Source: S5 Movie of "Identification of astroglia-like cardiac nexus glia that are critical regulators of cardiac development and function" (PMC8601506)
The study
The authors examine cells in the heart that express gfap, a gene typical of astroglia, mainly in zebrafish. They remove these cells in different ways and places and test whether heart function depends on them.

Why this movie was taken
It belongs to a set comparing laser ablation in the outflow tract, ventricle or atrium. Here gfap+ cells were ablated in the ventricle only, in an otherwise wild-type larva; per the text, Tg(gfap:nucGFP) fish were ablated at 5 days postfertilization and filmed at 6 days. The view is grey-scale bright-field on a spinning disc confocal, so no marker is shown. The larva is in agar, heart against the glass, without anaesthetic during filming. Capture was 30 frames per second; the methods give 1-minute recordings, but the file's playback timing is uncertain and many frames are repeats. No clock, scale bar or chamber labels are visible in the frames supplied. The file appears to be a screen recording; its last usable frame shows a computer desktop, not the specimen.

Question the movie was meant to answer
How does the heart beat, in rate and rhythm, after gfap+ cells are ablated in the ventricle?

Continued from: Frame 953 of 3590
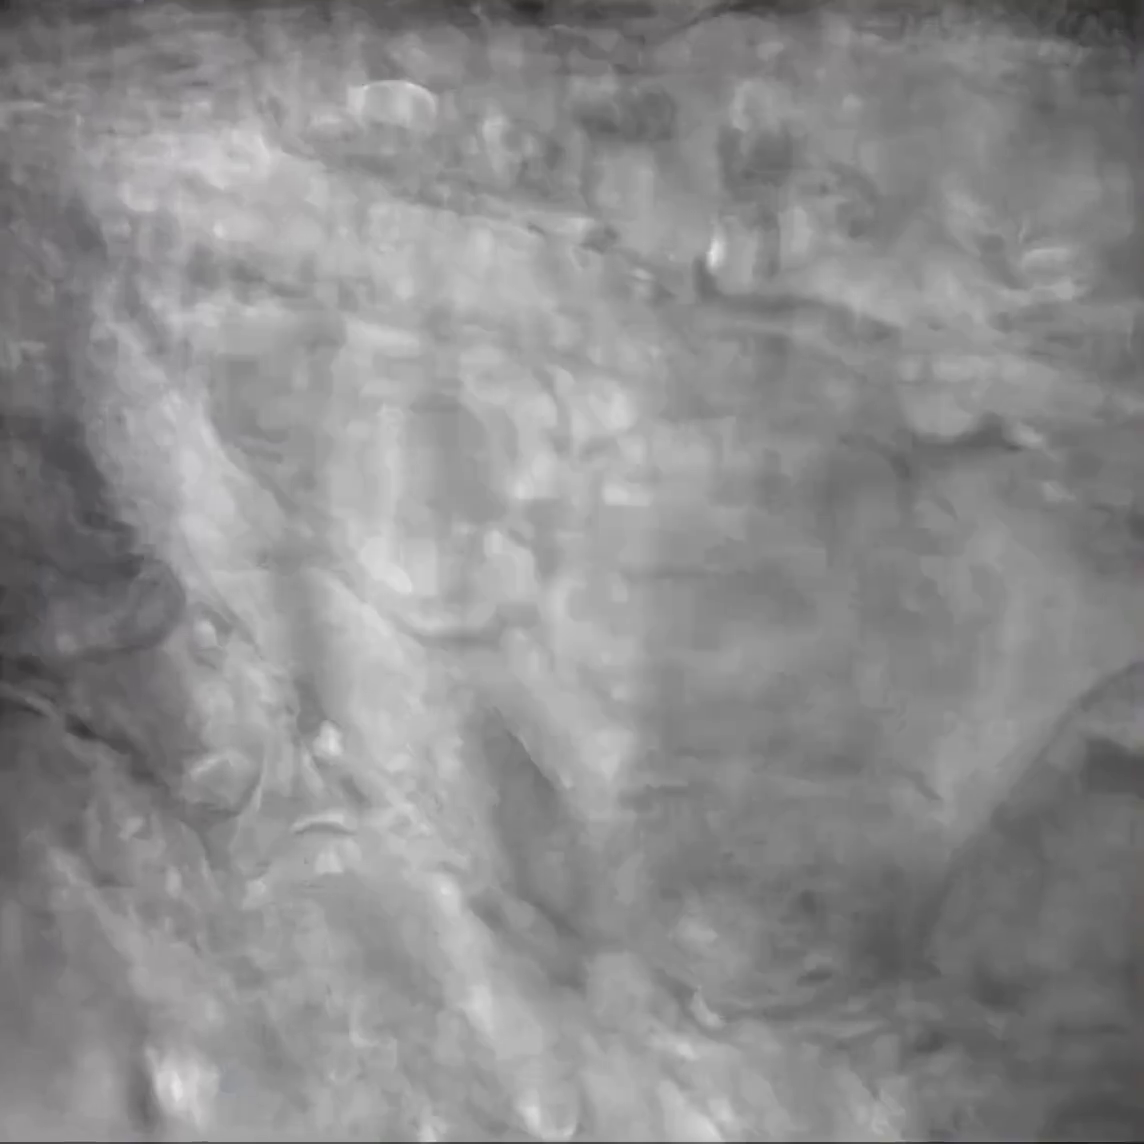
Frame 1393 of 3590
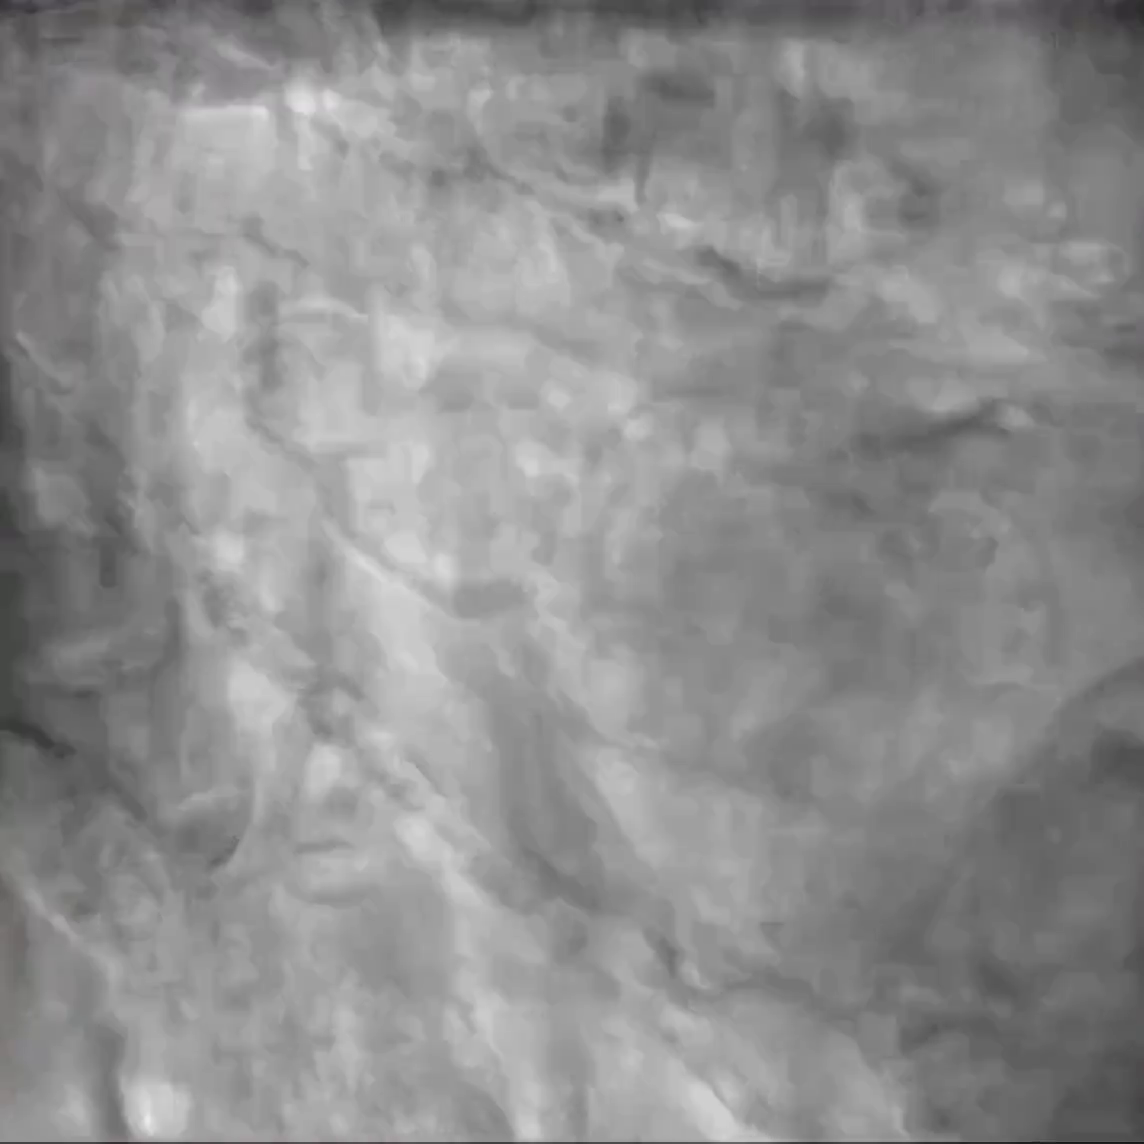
The heart keeps its regular cycle through about 22 beats, one per roughly 20 frames. The broad ventricle is shrunken in some moments and a distinct round chamber in others, and it is round again now. Each time it rounds up, the region below it becomes pale, as expected if the atrium there has just emptied into it. Each time it shrinks, that region darkens with returning blood and a pale crescent opens at the far border. The rounded state is therefore ventricular filling, and the paired changes above and below fit atrial emptying better than a swing of the whole heart.

The round-ended neighbour and adjoining tissue settle into a slightly different resting position early in the interval and keep it through many beats. From that new position they still make brief excursions toward the heart. A slow posture change with separate quick jaw or gill movements explains both, and neither depends on the state of the ventricle.

No beat is clearly missed here, so the rhythm looks regular a day after ventricular ablation.

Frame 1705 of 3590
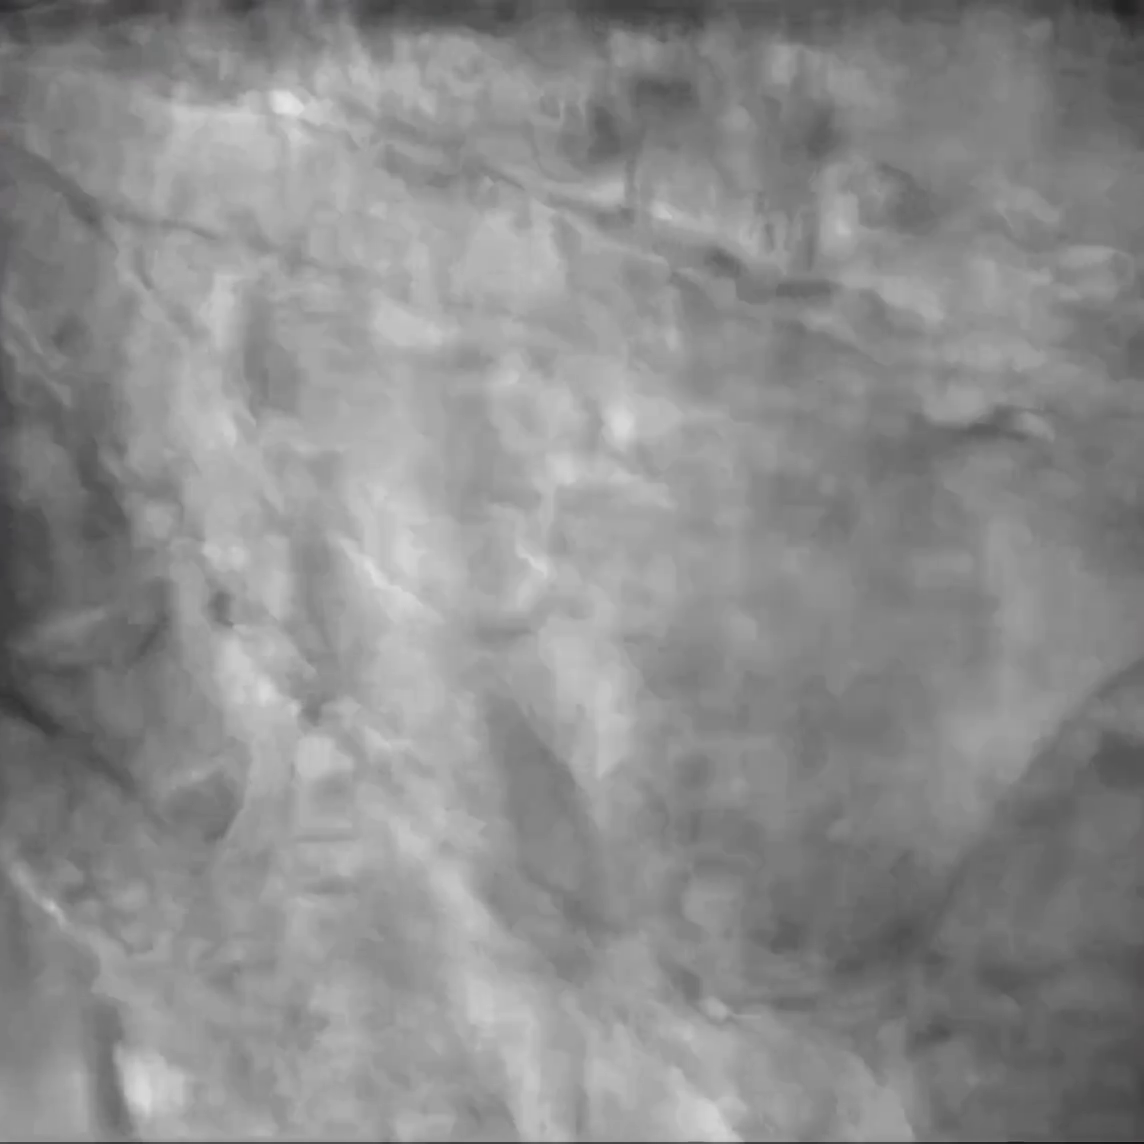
The heart cycles on for about 15 beats, and the exchange between atrium and ventricle is clear. When the broad ventricle is rounded, the region below it is pale, so the atrium there has emptied. When the rounding is lost, as now, dark tissue reaches further down, a pale patch opens between the bulbus and the dark wedge, and a pale crescent opens inside the curved far border. The dark tissue is probably the atrium swelling with blood, while the pale patch and the crescent are probably pericardial fluid filling the room left by a contracted ventricle. Both ends of the ventricle draw inward together, which favours contraction over a swing of the whole chamber.

The round-ended neighbour moves in some contracted states and not in others, so it still seems to act independently of the beat.

The beat interval stays close to 20 frames throughout, with no lasting change in rate. In this larva the ventricle contracts regularly a day after its gfap+ cells were targeted.

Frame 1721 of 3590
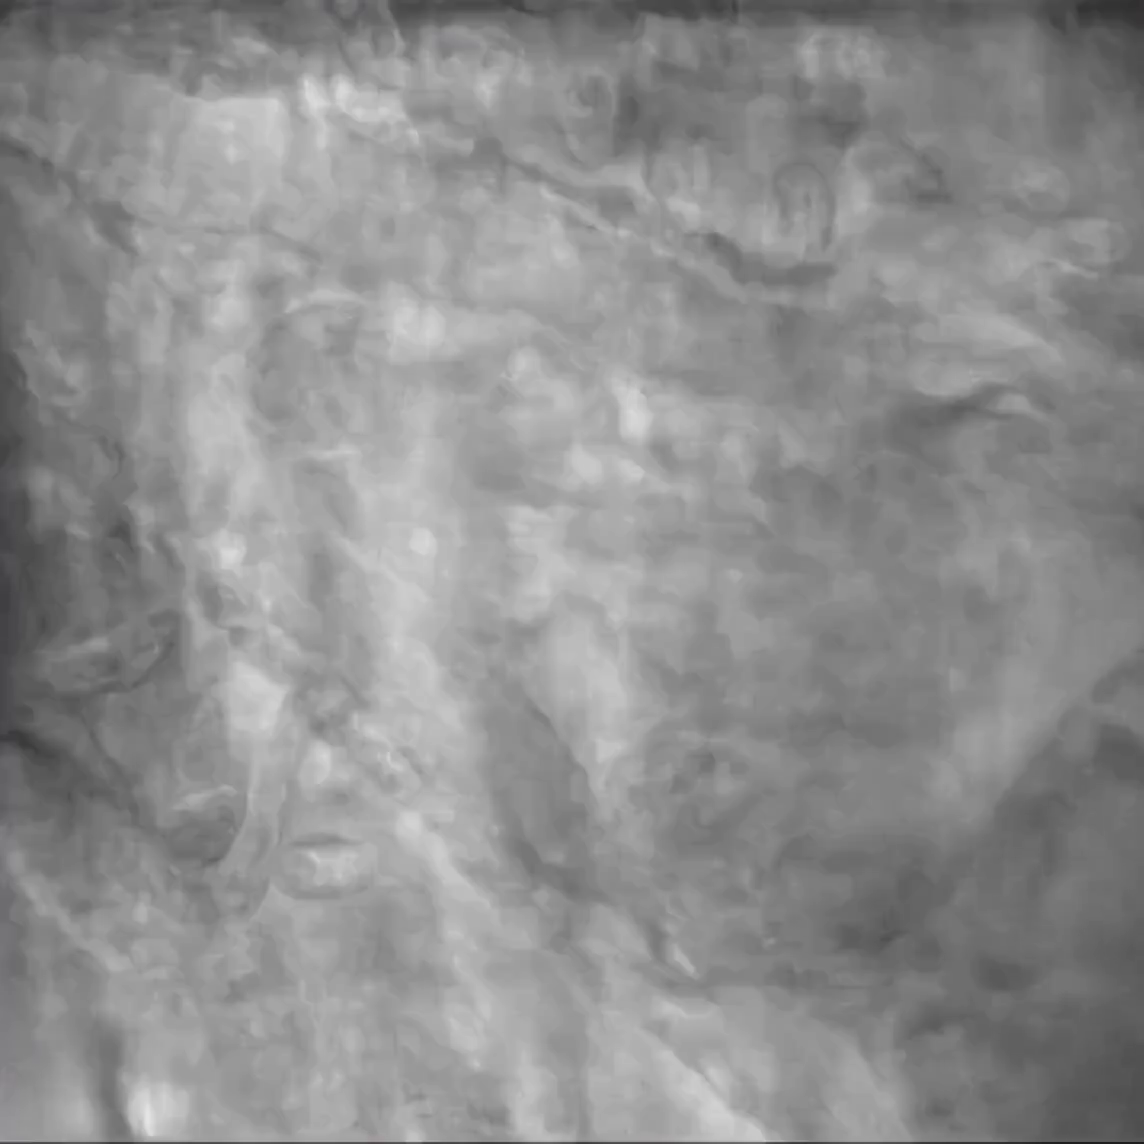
Less than one beat passes here, and it shows the ventricle going from contracted, through filling, to its next ejection. The broad chamber begins shrunken, with a strong crescent inside its far border and dark tissue below. At the third sampled moment the central cup is full with a sharp lower wall, so the bulbus has just been distended by an ejection, and it has lost that outline again a few frames later. The bulbus is probably recoiling and passing blood on toward the gills. In fish it is an elastic, non-contractile chamber that smooths flow through them (PMC8596013).

The pale space beside the dark wedge is broad while the ventricle is small and shrinks as the chambers swell, so it is probably pericardial fluid. The crescent appears both before the cup fills and after it has emptied, as expected if it follows ventricular contraction in two successive beats.

The full-cup state lasts only part of a beat of about 20 frames. The neighbouring tissue shifts with the cup full and soon returns, a coincidence that one beat cannot distinguish from a link.

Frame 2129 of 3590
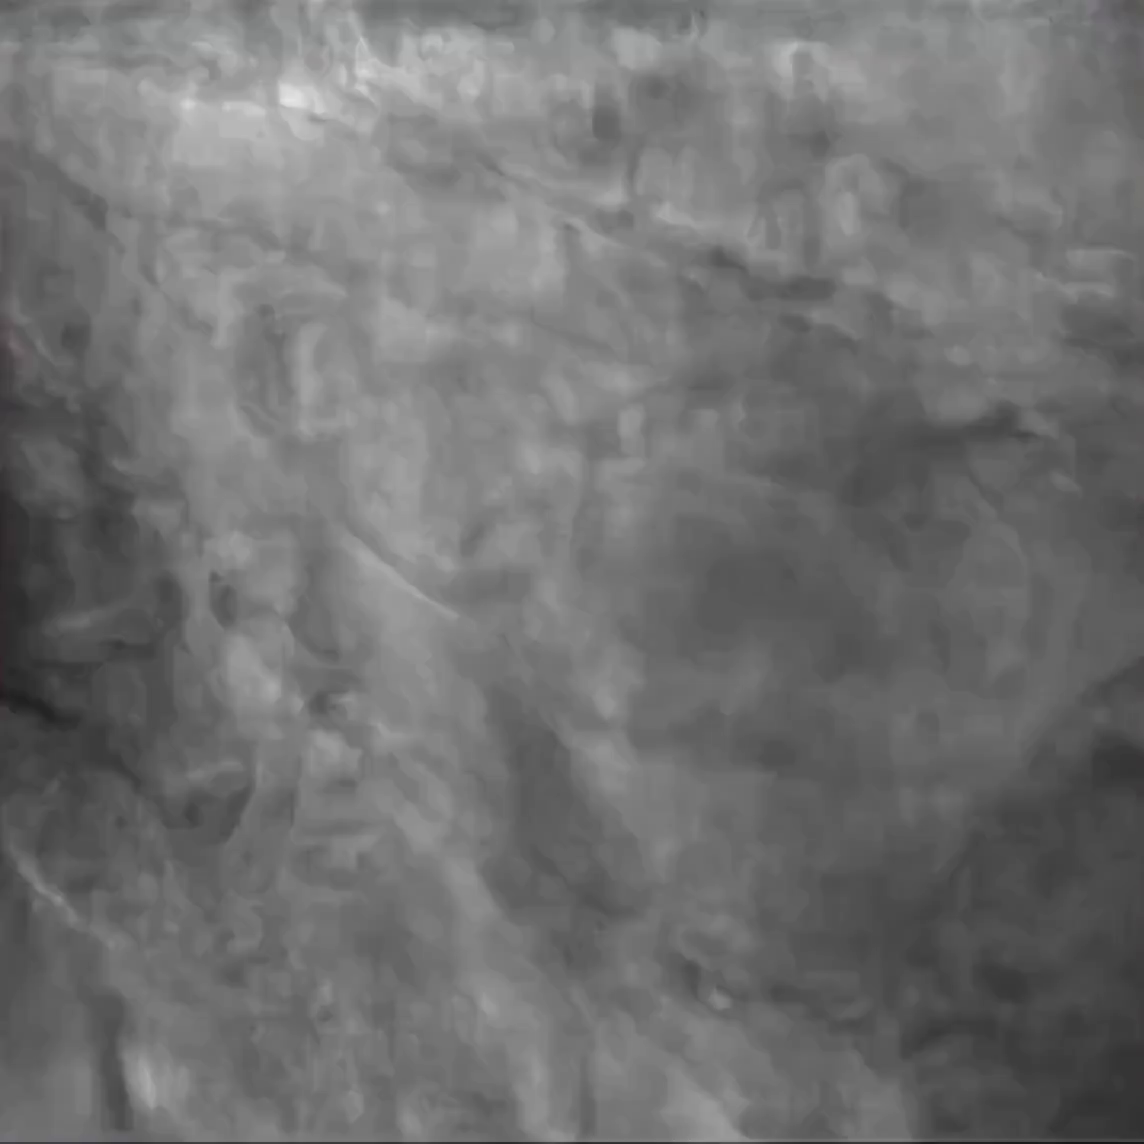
The heart continues for about 20 beats at one per 20 frames, and the broad ventricle is the clearest guide to the cycle. In some sampled moments, including now, it is rounded and presses toward a narrow bulbus, with the region below it pale, so it has filled from the atrium. In the others its edge is drawn back and the far crescent is strong. Among these, the bulbus cup is once broad and full, as in ejection, and once indistinct, as after it has recoiled. Atrial emptying, ventricular filling, ejection into the bulbus, then bulbar recoil while the atrium refills would give these combinations. The order within a beat is supported when many beats are aligned by phase.

The pale pericardial space stays open beside the full cup, because the ventricle is then already small.

The round-ended neighbour shifts in both ventricular states, favouring jaw or gill movement. The beat interval holds steady a day after ventricular ablation.

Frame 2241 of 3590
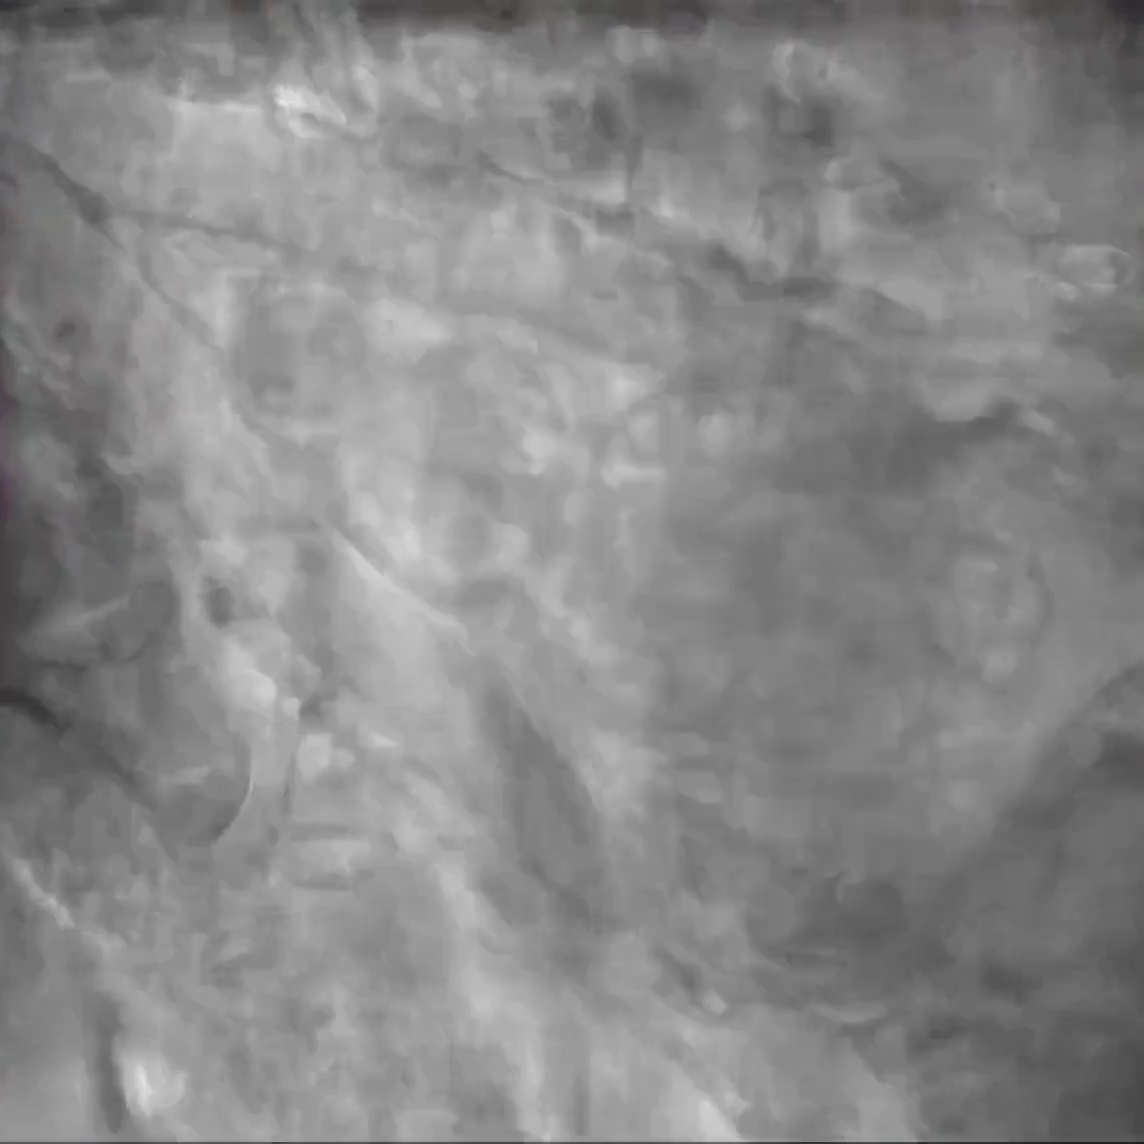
The ventricle keeps filling and emptying through between five and six beats here. It is round and full at the start, with its near edge pressing toward the bulbus and the atrial region below pale. Within about 20 frames it contracts, opens a strong crescent inside its far border while the region below darkens, and rounds up again. The same exchange then repeats. At the end the ventricle's near edge is drawn back and a curved contour lies inside the far border, probably part of its wall.

The beat lasts about 20 frames, so views taken about 19 frames apart fall at nearly the same stage of successive beats. A run of drawn-back states at that spacing is a stroboscopic effect, not a ventricle that fails to fill. The bulbus cup looks vague, then full, then small as it is distended and recoils.

Neighbouring tissue moves briefly toward the heart on a few occasions and returns, without a matching change in the ventricle, which favours jaw or gill movement. The rhythm shows no break in this interval.

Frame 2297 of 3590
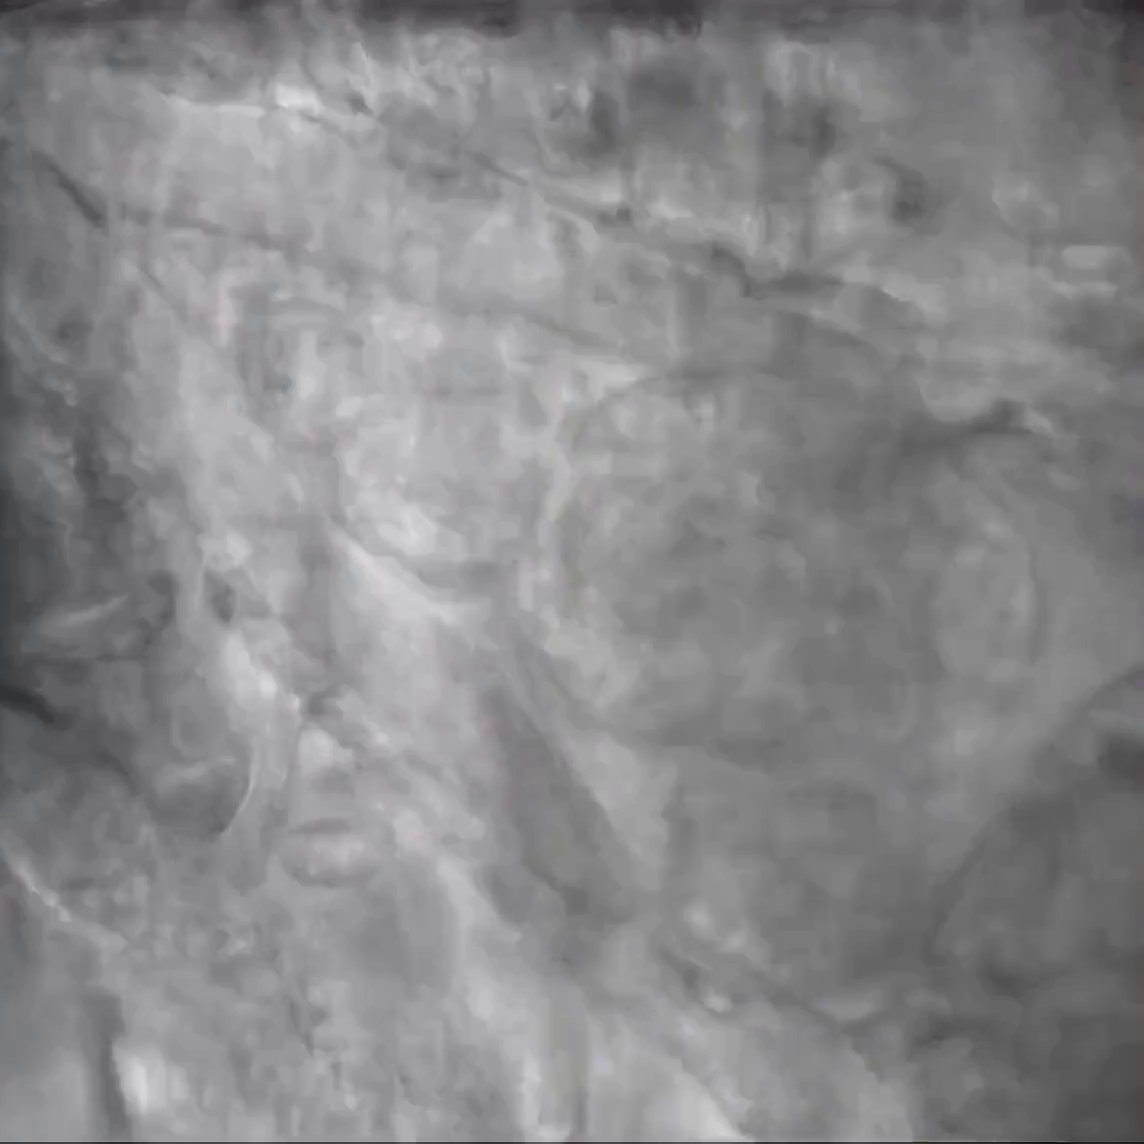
The ventricle fills and ejects nearly three times here, and it is full at the end. Its near edge comes back within a few frames as a smooth curve pressing toward the bulbus, while a curved wall appears inside the far border where the pale crescent was strong just before. Both ends of the chamber have moved outward, which fits filling. The region below turns pale at the same time, as expected if the atrium there has emptied into the ventricle. The bulbus beside it is narrow, as it should be late after the previous ejection, before the next one distends it.

This filling was not the first in the interval; the earlier ones fell between sparse samples, so the drawn-back states before it were parts of separate beats.

The neighbouring tissue jerks toward the heart once, midway, while the crescent is strong, and is soon back. In another crescent state it barely moves, so a jaw or gill movement still fits best. Atrium, ventricle and bulbus remain in sequence.

